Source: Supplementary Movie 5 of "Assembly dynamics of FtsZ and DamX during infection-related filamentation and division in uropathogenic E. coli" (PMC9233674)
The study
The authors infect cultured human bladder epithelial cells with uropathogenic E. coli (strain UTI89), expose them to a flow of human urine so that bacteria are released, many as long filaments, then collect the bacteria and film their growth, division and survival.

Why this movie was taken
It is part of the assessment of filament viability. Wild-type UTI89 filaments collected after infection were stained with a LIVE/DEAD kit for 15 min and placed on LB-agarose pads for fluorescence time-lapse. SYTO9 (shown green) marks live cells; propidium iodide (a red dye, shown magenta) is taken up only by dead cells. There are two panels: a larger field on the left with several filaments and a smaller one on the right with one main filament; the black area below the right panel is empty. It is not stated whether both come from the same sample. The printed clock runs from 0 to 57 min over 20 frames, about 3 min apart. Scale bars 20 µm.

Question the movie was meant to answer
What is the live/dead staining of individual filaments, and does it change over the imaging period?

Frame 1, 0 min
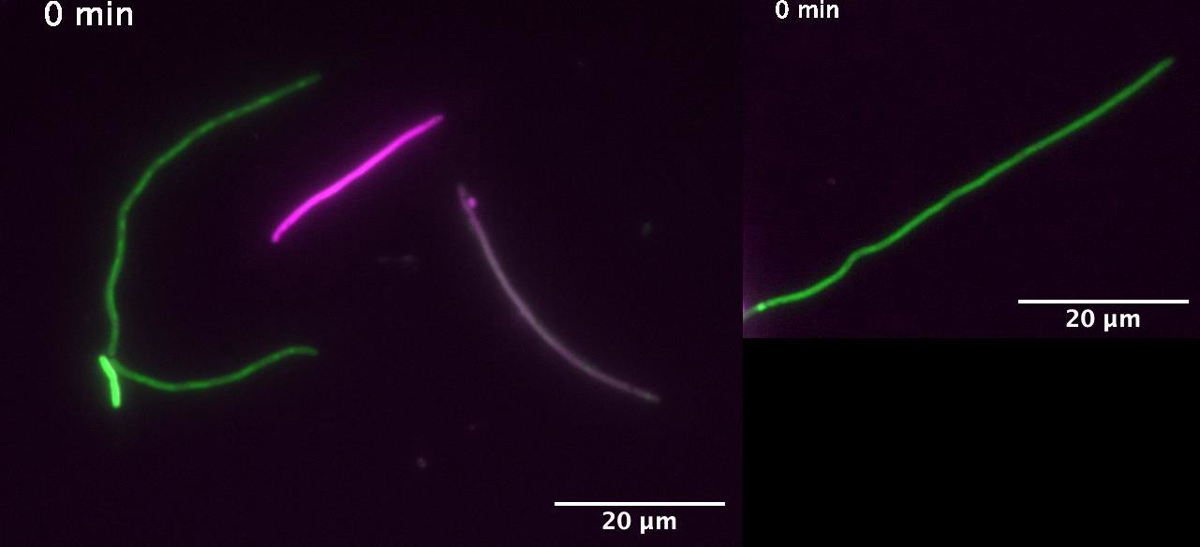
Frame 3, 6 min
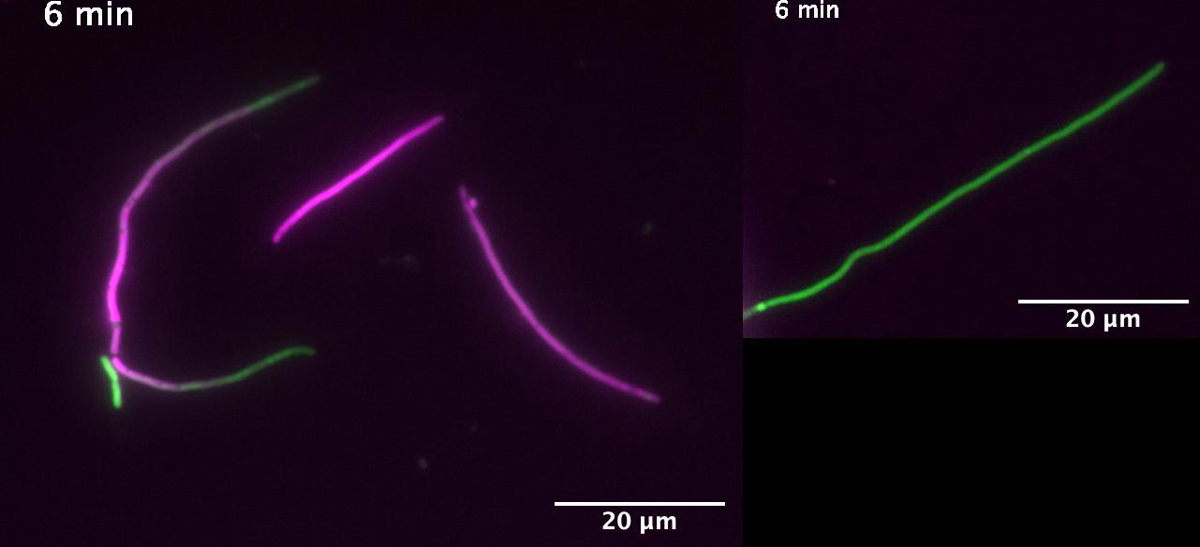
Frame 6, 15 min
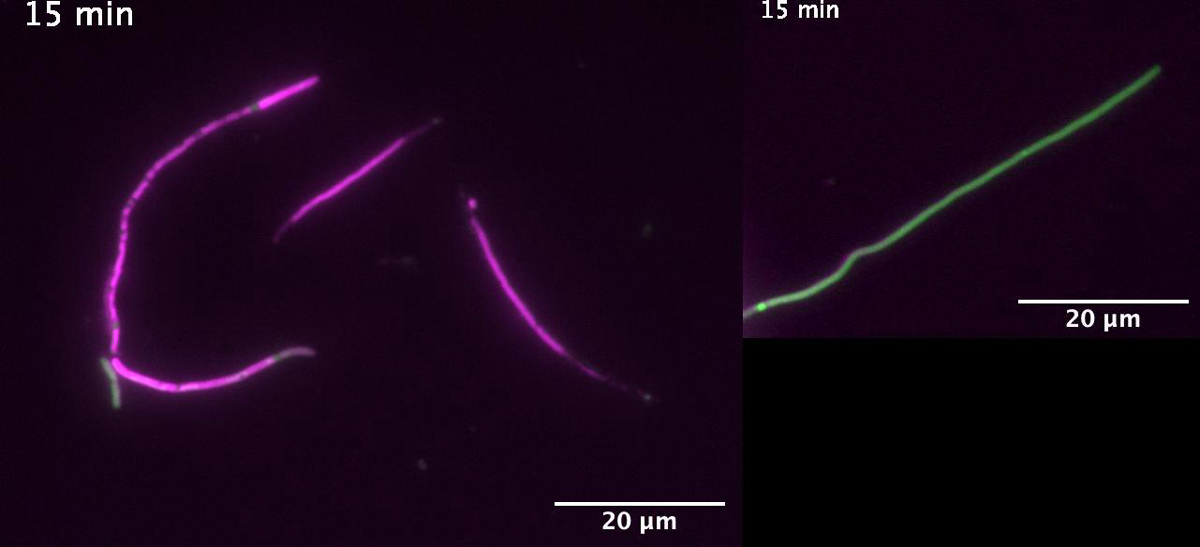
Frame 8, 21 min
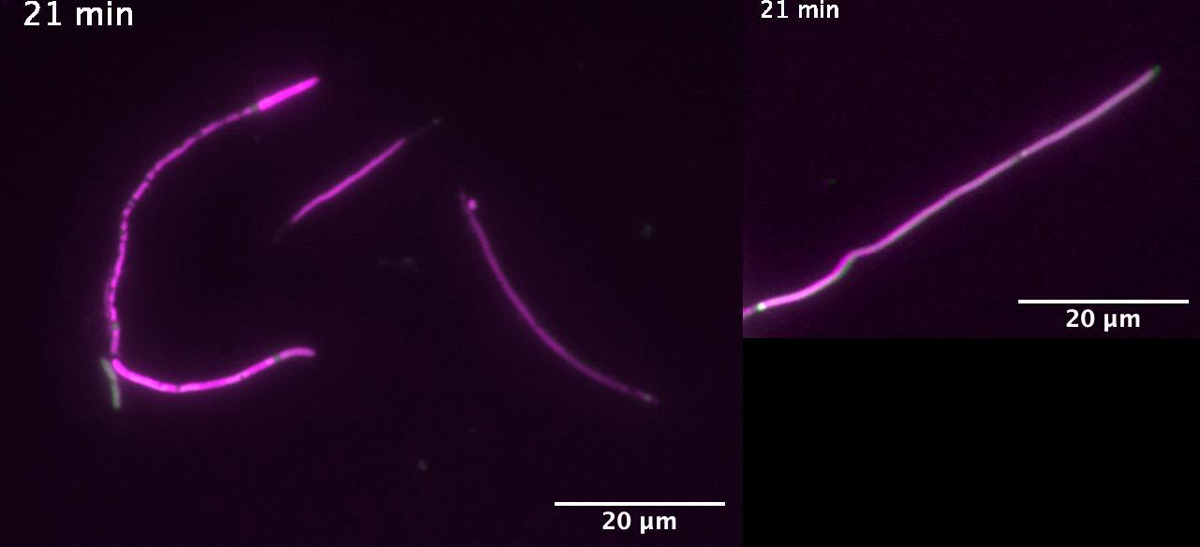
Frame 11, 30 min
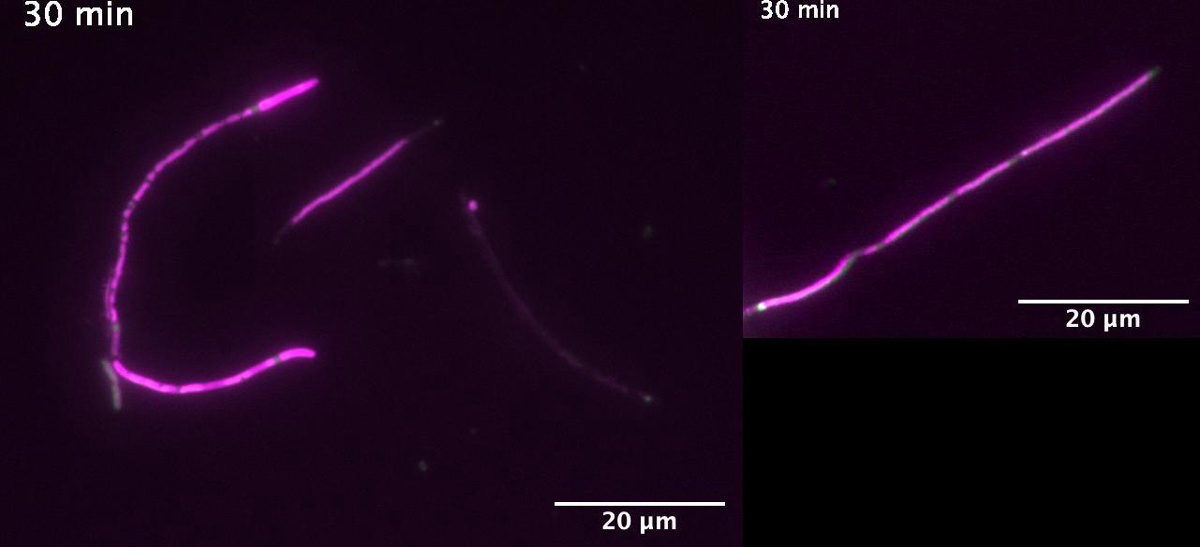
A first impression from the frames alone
Propidium seems to fill the lower arm in steps that end at fixed internal boundaries. At 6 min strong propidium ends part-way along the lower arm. A thin dark cut is visible at about the same place from 12 min, and the SYTO9 image at 0 min may already show a faint notch there. The next segment then fills up to the gap behind the tip, and the terminal segment fills last. The notes treat this advance as one front slowed by nucleic acid capture. Stepwise filling would instead suggest leaky or closed partitions inside a filament thought to be undivided, each delaying death of the next segment.

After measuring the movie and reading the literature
Death dye pauses at one filament's ends
In one dying infection-derived bacterial filament, the death dye spreads along the body as a mostly smooth front but is held up for about four minutes at a gap 5 µm from one tip, and more weakly near the other tip, as if the ends were nearly divided cells.

What cannot be tested comes first. Movie 5 has no membrane or septum label, no bright field, and one frame per 3 min, so no wall is seen. Only two filaments take up PI during filming, and one of them shows the pause.

In the curved filament PI appears first just above the bend and runs outward along both arms. The first reader saw two stops in the lower arm. They behave differently.

The stop at the tip gap is real. PI is two- to three-fold higher on the body side at 9-12 min and levels by 24 min. Crossing costs 3.4-5.4 min, against at most 2.7 min elsewhere on that arm. A diffusion model with nucleic-acid capture improves from 15.75 to 11.15 grey levels with one barrier beside this gap, and hardly at all with a barrier at seven sites from 420 to 540. The other tip gives weaker support: a barrier helps in frames 2-4 (9.49 to about 7.6) but not once frame 5 is included, and the delay vanishes at high thresholds.

At the mid cut there is only a kink. It exceeds the local null at 6-12 min, but the gradient passes through unchanged, a nearby gap gives similar ratios, and a barrier there gains nothing. The SYTO9 notch at 0 min is no deeper than at a control site. The right-panel filament later opens four gaps with no sharp stop and shows no delayed tip. So stepwise filling along the body is not supported.

The likely cause, inferred, is polar division. The paper reports mostly polar divisions and first newborns of 4.66 µm, matching the 4.7 µm lower tip; the upper end, 8.2 µm, fits less well. A leaky septum, or a finished end cell failing later on its own, would look the same here.

One filament elsewhere shows the same logic directly. In Movie 1 the middle filament constricts at two sites, empties up to one constriction, loses the next segment a frame later, and leaves a fluorescent end piece to the last frame. Movie 4's filament fades along its length, with no surviving end seen.

Fig. 1e prints a green end cell beside a PI-positive body, undiscussed in the passages read. The nearest other paper opened, on Streptomyces, shows live and dead compartments with the same dyes. What is left is the time course in one UPEC filament: a new case of a known kind.

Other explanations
(1) One smooth capture-slowed front, no partition. For: describes the body and mid cut; a barrier at 463 does not lower the error. Against: fails at the lower tip gap. Body ~0.75; lower tip ~0.15.
(2) Dark gaps are nucleoid-free space. For: s~500 and 547 open later without a lasting step; the right filament opens gaps at s~130, 155, 240, 312 without a sharp stop. Likely for most late gaps, perhaps 463 (~0.6). Against at the lower tip: PI differs across it while SYTO9 is similar (71 vs 64, frame 1).
(3) The tip is a finished, separate cell that became permeable later by itself. Not separable from a leaky septum here; ~0.3 for the lower tip, as a form of partition.
(4) Local envelope permeability differs with no internal wall. ~0.1; would need to coincide with the gap by chance.
(5) Display artefact. Tip steps occur at unsaturated values and drift is about 2 px through frame 9: <0.05 at the lower tip. It may sharpen the mid cut.

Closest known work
PMC4909990 (opened in passages), nearest: in Streptomyces hyphae PI and SYTO9 show alternating live and dead compartments, and photobleaching shows cross-membranes, some protein-impermeable. Same: dye marks compartments in a multinucleoid bacterial filament. Differs: static staining, specialised FtsZ-independent membranes, another organism, no dye front.
PMC5061873 (opened in passages): E. coli filaments lacking FtsZ admit PI, measured by flow cytometry; no position along the filament.
PMC9233674 (source, opened): same filaments, polar division, live end beside dead body in Fig. 1e; no dye front or pause in the passages read.
Listed by search, not opened: PMC5007472, PMC5509375 (single-cell permeabilisation timing).
Left as new: the time course of a PI front delayed at the end of one UPEC filament, and lysis stopping at constrictions in one more. Ten title/abstract searches found no such report. That closing E. coli septa separate cytoplasms is established knowledge.

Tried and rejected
First centre line missed bend and tip, retraced. First model fits were unconverged: a barrier at 463 seemed to help (28.94 to 16.21) but a sham pair helped as much (17.06); refitted. With a barrier at 569 fixed, a second one at 463 changes RMSE only from 13.09 to 13.02, less than at 435 or 450 (12.89). SYTO9 notch as evidence: rejected. Upper-arm evidence fails at high thresholds and when frame 5 is included. Right filament: arrival jump at s~30 is the trace start at the frame edge, ignored; tip zoom shows no delayed terminal segment. Movies 3 and 4 checked, no segmental death seen.

